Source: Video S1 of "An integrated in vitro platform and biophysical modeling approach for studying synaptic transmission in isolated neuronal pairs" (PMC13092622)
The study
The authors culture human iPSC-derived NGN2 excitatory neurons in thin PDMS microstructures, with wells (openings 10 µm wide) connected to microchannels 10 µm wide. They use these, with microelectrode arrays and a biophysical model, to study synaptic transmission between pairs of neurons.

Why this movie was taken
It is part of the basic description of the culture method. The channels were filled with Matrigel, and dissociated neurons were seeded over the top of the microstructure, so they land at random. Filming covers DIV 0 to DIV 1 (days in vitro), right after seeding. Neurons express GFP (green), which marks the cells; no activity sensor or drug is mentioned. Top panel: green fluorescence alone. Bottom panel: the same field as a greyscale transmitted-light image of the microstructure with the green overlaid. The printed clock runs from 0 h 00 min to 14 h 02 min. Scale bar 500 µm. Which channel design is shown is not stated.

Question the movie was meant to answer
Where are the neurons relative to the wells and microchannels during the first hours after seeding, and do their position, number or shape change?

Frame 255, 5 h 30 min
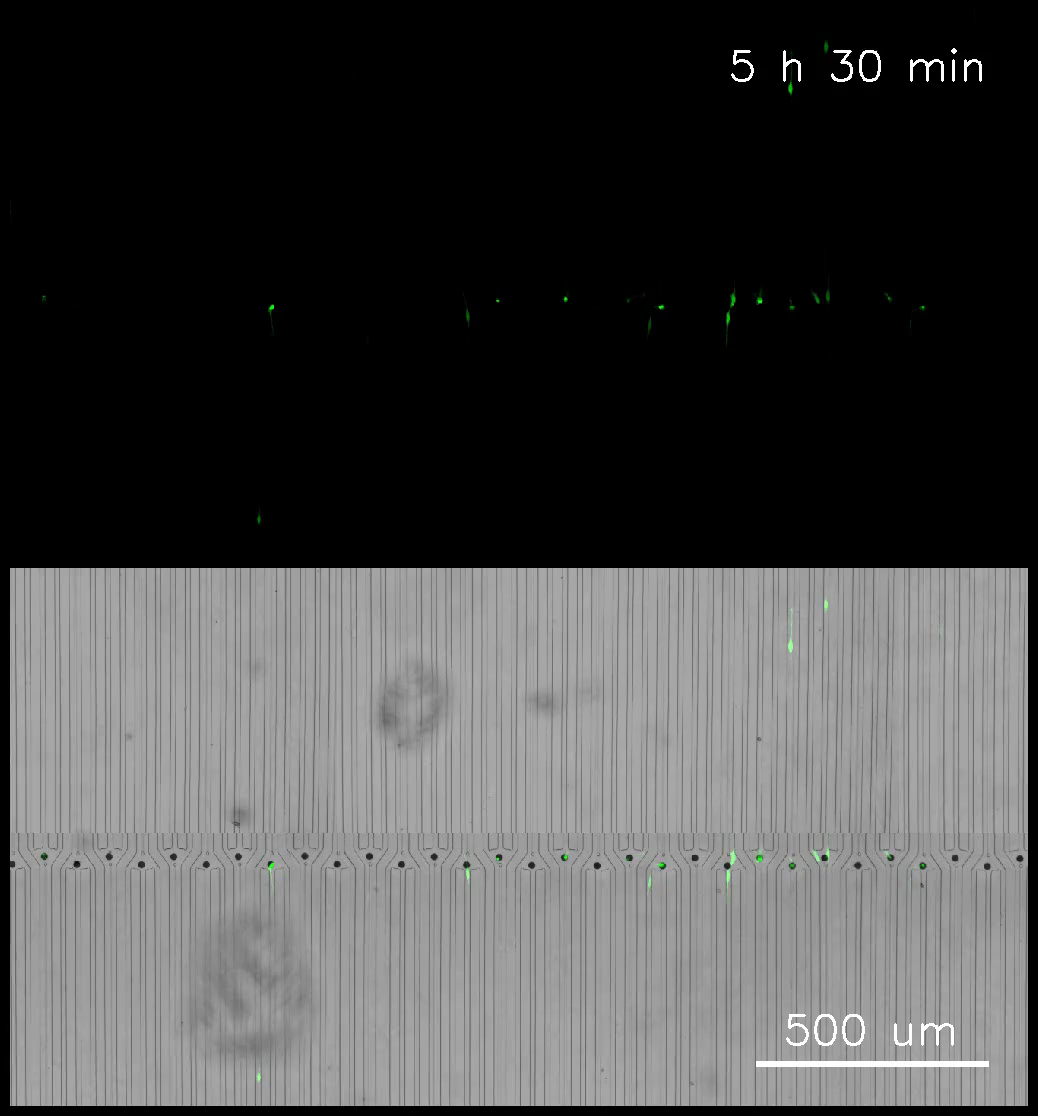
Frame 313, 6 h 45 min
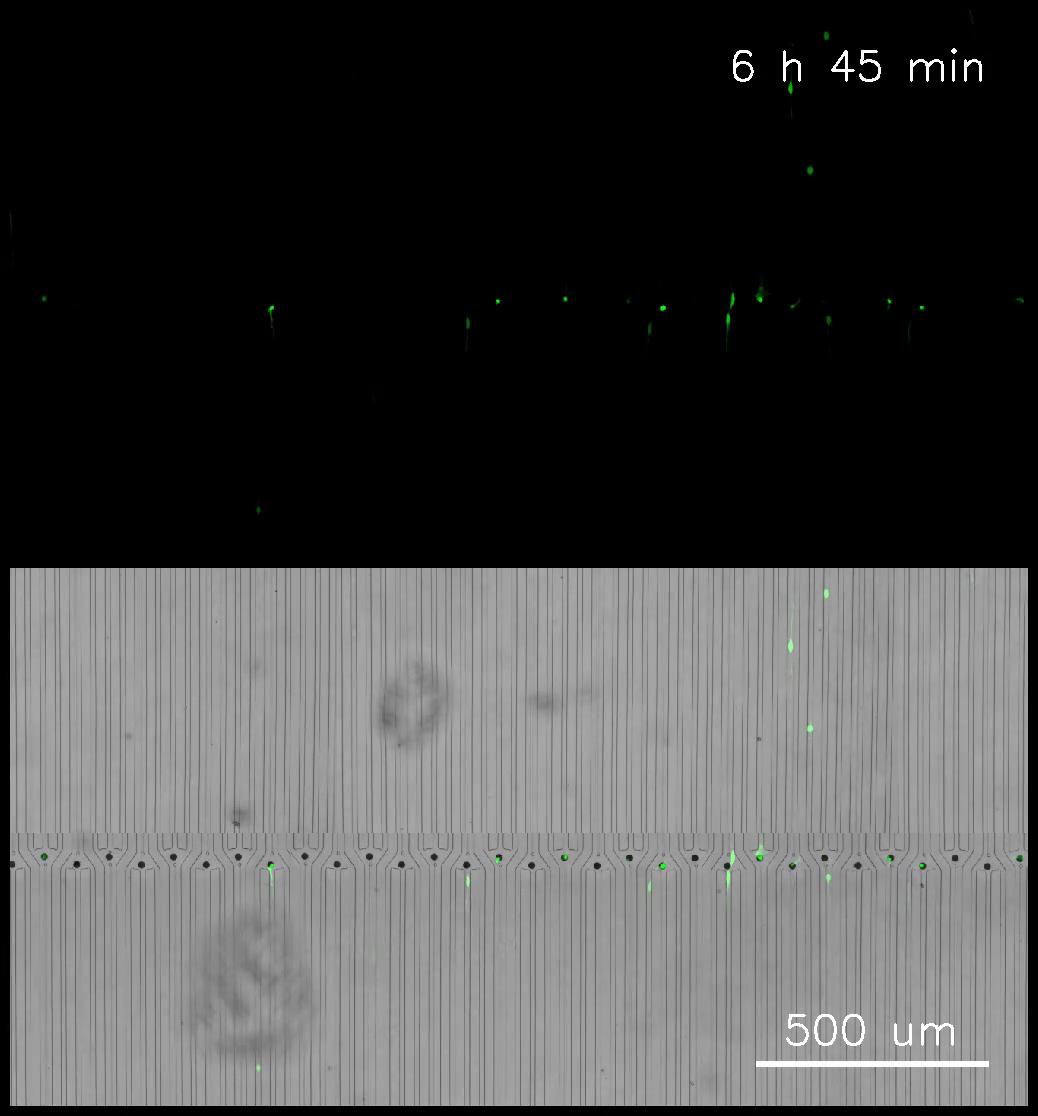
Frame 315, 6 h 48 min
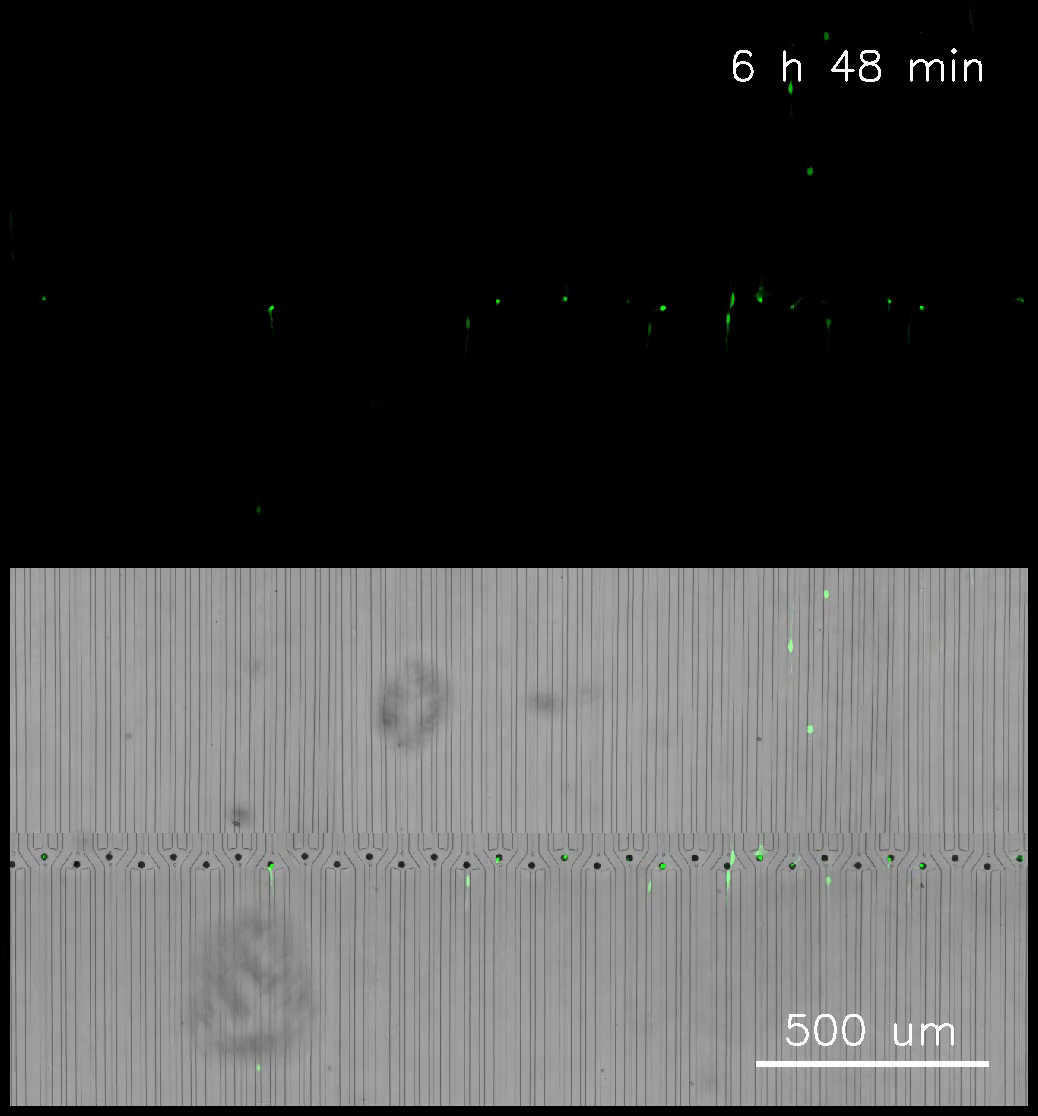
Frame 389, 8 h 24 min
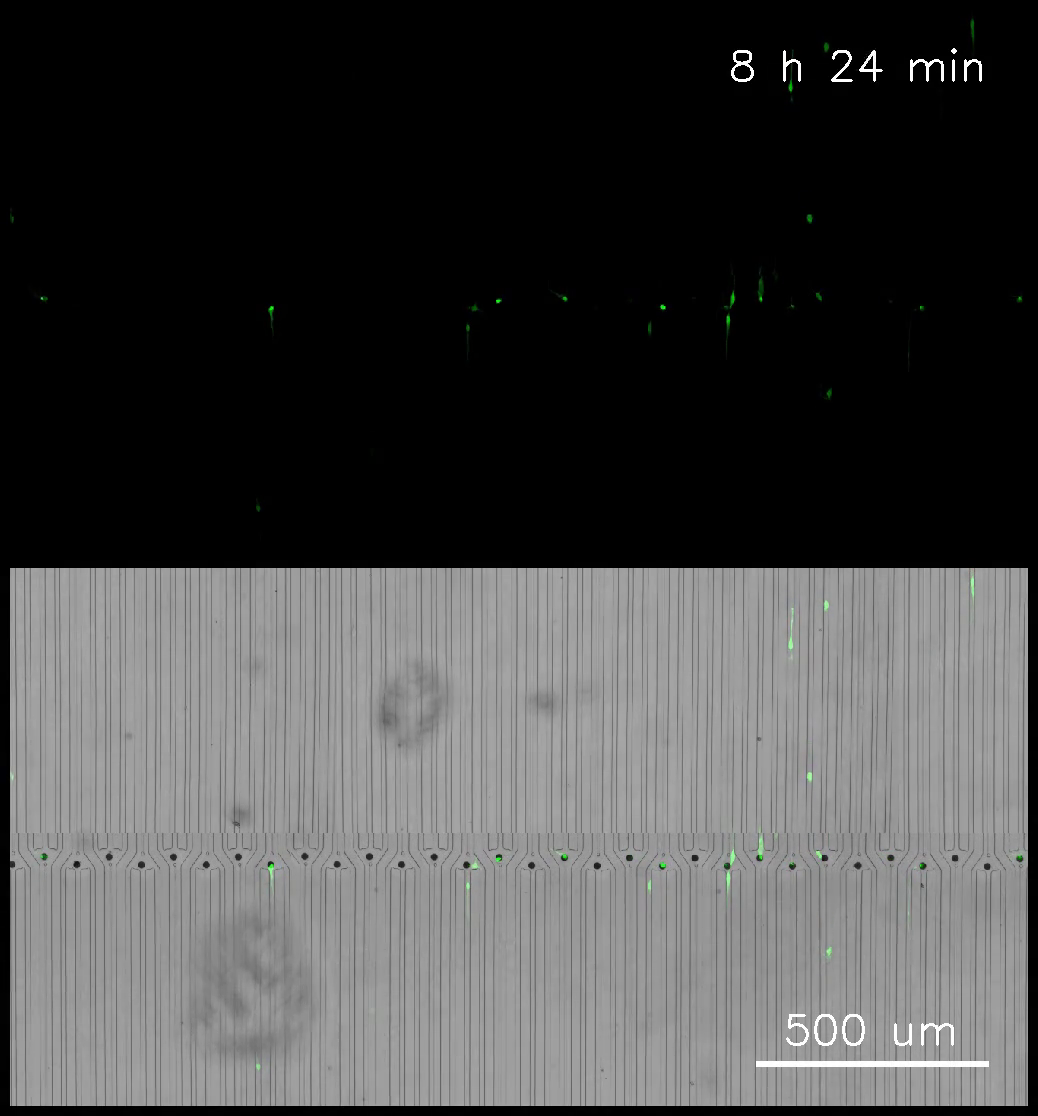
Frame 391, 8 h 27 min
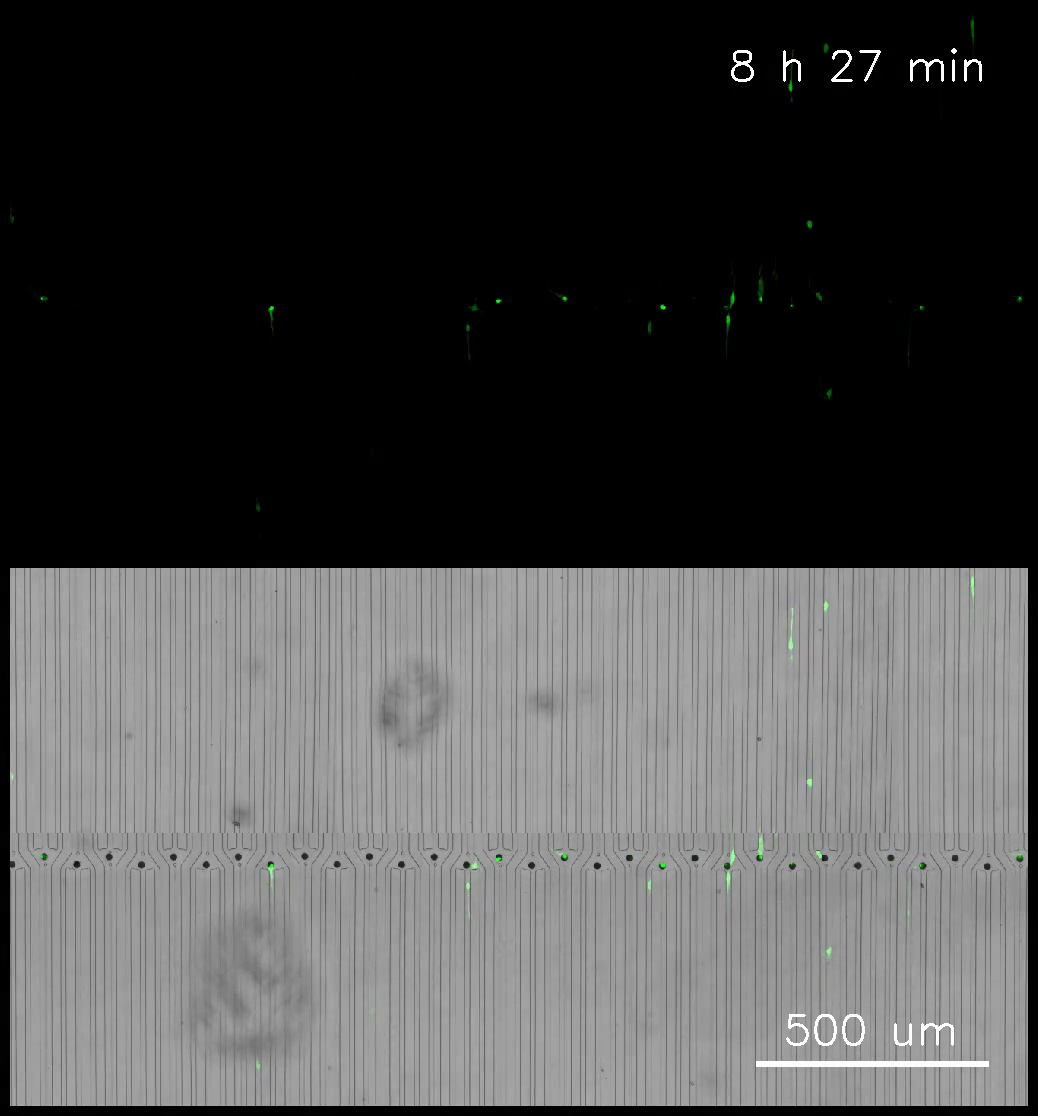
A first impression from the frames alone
A neuron runs about 270 µm at up to 6–7 µm/min, rounds up for over an hour, then returns fast with no clear leading process. Seen: the cell leaves its well after 5 h 30 min with a tapered front, stops as a compact body at 6 h 45 min, holds still, then returns at about 5 µm/min. Other cells do not move at the same time. Known: nucleokinesis usually follows a leading process and averages about 2 µm/min within steps in neocortical neurons [PMC2440755]; confinement can trigger contractility-driven motility in embryonic progenitors [PMC4328143]. Inference: a plated neuron may be able to use a weakly adhesive, contractile mode in a 10 µm channel. It may also be an incompletely differentiated or non-neuronal GFP cell, or be pushed by local flow.

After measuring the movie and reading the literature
One neuron sprints, rounds up, then reverses
In the first day after plating, one human stem-cell-derived neuron in a narrow gel-filled channel ran about 280 µm at up to 7 µm per minute, sat still as a small round body for over an hour, then ran back with only a short visible front, although the same cell showed a longer front process on two of its five runs.

First, what could not be tested: there are no beads, no myosin inhibitor, no membrane label and no identity stain for this cell. Flow in its own branch, mechanism and cell type therefore stay open. The claim rests on one cell in one movie.

The movement itself is real. Two bright cells first travel as a pair above one well. After about 5.4 h the brighter one, A, enters the left side branch of the same well; three upward branches open there, so no wall is crossed. It starts at 2.5 µm/min with a tapered front, speeds up to 6.8 µm/min and stops 282 µm away. It sits as a round body, still within about half a micrometre, for 68 minutes, and returns at 4.75 µm/min. It rests again, makes a short third run and re-enters the well. No other separately tracked cell exceeds 3.4 µm/min; one 4.5 value comes from a track in which A and B merge.

The missing leading process is only partly secure. The visible front is short in 3 of A's 5 legs, two fast and one slow, and longer in the other two. On the return it is 6 µm (median), against 21 µm on the later return in the same channel and 41 µm for B. Long processes of that brightness would have been seen; a thin one below black level would not.

The first report erred on one point: B crawls the opposite way during A's rest. That argues against shared flow. Yet B stops just as A starts back, and both turn back near 10.6 h, so a shared cue is not excluded. A third cell, C, had a process in A's branch when A halted, but A restarted about 40 minutes after it was last seen, and the first hold had no visible neighbour. I do not claim contact as the cause.

The paper states that somata translocate along channels, and Figure 1Cii shows it; by 7 h A has left the crop, so its sprint is not in the panel. I found no speeds, pauses or reversals there. The nearest known result is the cerebellum: granule cells round up, stop for 30-220 min and restart, and basket/stellate cells reverse. Neocortical step speeds are lower; confined stable-bleb cells are faster.

I conclude that this is most likely active back-and-forth migration of an immature neuron, unusual mainly in speed. A contractile mode is possible but untested. Membrane label, beads and myosin inhibition would decide it.

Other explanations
(1) Contractile, weakly adhesive 'amoeboid' mode in confinement, as the first reader proposed: about 15%. For: compact body, high speed, flat channel. Against: slower than stable-bleb cells (17 µm/min confined, 8.5 in vivo); the same cell shows longer processes in the same channel. Blebs, actin and cortical flow are not resolved at 2.1 µm/px. A process dimmer than the black level would look the same.
(2) Incompletely differentiated or non-neuronal GFP cell: about 10%. Cells had 3 days of doxycycline and were used as received, without in-house validation; no stain. Against, weakly: it extends thin processes at other times, which does not prove neuronal identity.
(3) Local flow, or a tether to another cell: about 8%. For: the partial coincidence of A's and B's stops and turns. Against: dead stops, B moving oppositely during A's hold, Matrigel filling. Flow confined to A's branch is not excluded; the only candidate tracer, a faint dark line at y 180-185, may be a compression ghost and was not used.
(4) Tracking, clock or duplicate-frame artefact: about 2%.

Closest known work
NEAREST: PMC5483635 (opened), review of cerebellar interneurons. Granule cell somata change from spindle to sphere, stop for 30-220 min, then re-extend soma and leading process and speed up; basket/stellate cells reverse direction. Same: rounding, a pause of this length, restart, reversal. Left as new: one human NGN2 cell, in a microchannel, returning the way it came at 4.75 µm/min with a short visible front.
PMC2440755 (opened): neocortical neurons, mean 47-53 µm/h, step speed 1.8-2.4 µm/min, leading process 57 µm. Slower, longer process; suggests lower adhesion could raise speed.
PMC4328143 (opened): zebrafish progenitors become fast stable-bleb cells in confinement. Not neurons, faster, blebs imaged.
PMC7118143 (opened; only a methods passage returned): human iPSC dopaminergic neurons migrate according to cell-body shape (abstract). Confinement and speed not checked.
PMC8963377 (opened): PDMS circuits with iNeurons, channels too low for somata to enter.
Abstracts only: PMC11790904 and PMC7490296, saltatory two-step migration; PMC3236753, multidirectional interneuron migration.
My searches were few, so 'not found' is weak evidence of newness.

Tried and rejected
Are fast runs common? Only A exceeds 3.4 µm/min, apart from the unassignable merged A/B fragment. Global drift: rejected, stationary cells stay put. Shared flow: A and B are not positively correlated (r = -0.27), but their stops and turns partly coincide, so only weakly rejected. Passive debris as tracer: the dark line at y 180-185 fades and may be codec residue. Overlay panel as extra dynamic range: no hidden process, but no more sensitive. Neighbour contact as the cause of stopping: seen at 1 of 2 holds and badly timed at restart, so not claimed. Limits: signal under the black level is lost, so absence of a thin process cannot be claimed; fits for the slow start and third run have residuals of 2-7 µm, so those speeds average curved tracks.

